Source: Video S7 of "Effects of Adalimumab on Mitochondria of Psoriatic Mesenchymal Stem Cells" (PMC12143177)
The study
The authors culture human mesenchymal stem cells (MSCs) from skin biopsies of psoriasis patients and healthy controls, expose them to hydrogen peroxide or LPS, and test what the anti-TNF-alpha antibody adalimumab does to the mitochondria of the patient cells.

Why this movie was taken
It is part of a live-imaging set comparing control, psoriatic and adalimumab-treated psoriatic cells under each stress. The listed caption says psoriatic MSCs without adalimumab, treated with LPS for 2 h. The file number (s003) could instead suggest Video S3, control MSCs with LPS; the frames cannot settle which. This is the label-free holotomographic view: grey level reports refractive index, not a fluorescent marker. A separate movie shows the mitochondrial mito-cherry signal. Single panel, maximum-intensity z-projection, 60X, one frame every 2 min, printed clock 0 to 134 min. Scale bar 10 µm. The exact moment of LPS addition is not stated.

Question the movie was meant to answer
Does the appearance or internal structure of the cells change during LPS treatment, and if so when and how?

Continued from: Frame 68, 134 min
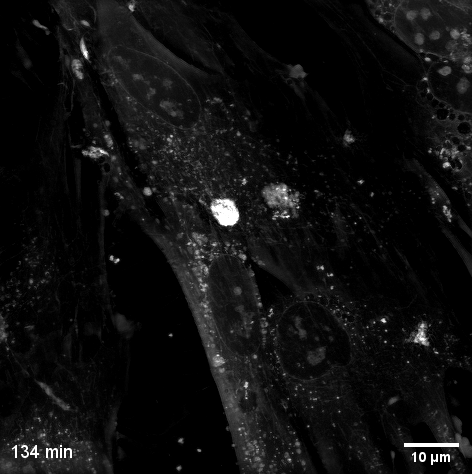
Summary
These skin mesenchymal stem cells remain attached by balancing actomyosin pull against adhesions, while overlapping sheets slide and carry nuclei and organelles along. Thin margins withdraw over the first 28 min, leaving probable retraction fibres. The central nucleus retreats about 9 µm along its cell by 46 min, then returns, passes its starting position near 90 min and is about 5.5 µm beyond it by 118 min, while specks in the gap stay put. The lower nucleus creeps about 4 µm the opposite way during that retreat, then joins the later slide, covering about 14 µm by 102 min. Clefts between the cells open, reseal and reopen (28-76 min). Neighbouring cells shear at 84-102 min; meanwhile the upper nucleus, steady until 84 min, rotates 25-30° by 108 min as the granule-rich sheet takes back its last strand. After about 120 min the slide partly reverses. The far cell holds vacuole-like compartments from clock 0. Nucleoli persist and I see no blebbing of the central cell bodies. The forces are inferred; refractive index shows mass, not actin or myosin.

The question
Partly. Appearance does change: margins retract early (0-28 min), contacts open and reseal throughout, and organelles move with the nuclei (compare 0, 46 and 118 min). Internal structure changes less. Round, low-index voids sit beside the far cell's nucleus from the first frame; those that become conspicuous from 60 min lie near a second nucleus sliding in from the field border, so they do not show an onset of vacuolation. The central cell's ring-like granules come and go.

The companion mito-cherry recording listed as psoriatic with LPS overlays this field at matching times, with its network around the upper nucleus, which supports the psoriatic caption. That network moves about 9 µm toward the upper nucleus by 120 min but keeps a similar area and number of pieces, so it is rearranged without evident fragmentation. Whether LPS caused any of this is not answered: addition is undated, and the listed control recording also received LPS. There too, cytoplasm is vacuolated from the first frame and ruffles enclose round voids, so neither feature is particular to patient cells.

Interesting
1. The far cells' voids have low refractive index, so they are unlikely to be lipid droplets; swollen endolysosomes or macropinosomes are possible. I am confident that they are present from the start, doubtful that they increase, and unsure of their identity. Fluorescent dextran, LAMP1 labelling and a PIKfyve or macropinocytosis inhibitor, with untreated cells, would test this.

2. The dense body travels about 30 µm by 102 min, and the round body that starts over the central nucleus makes a journey of similar length the same way, even while that nucleus goes the other way until 46 min. Cortical flow over the cells could carry both. I am confident of the movements, not the mechanism. Surface beads, actin and nuclear reporters, and blebbistatin or nocodazole would separate surface flow from nuclear transport.

3. The upper nucleus rotates just as its cell's sheet withdraws, and rotation of several organelles together has been seen by holotomography in other mammalian cells (PMC6922317). Unequal actin pull on the nucleus is my guess. I am confident of the turn, to within several degrees. Actin and nesprin imaging, with LINC disruption, in patient and control cells with and without LPS, would test it.

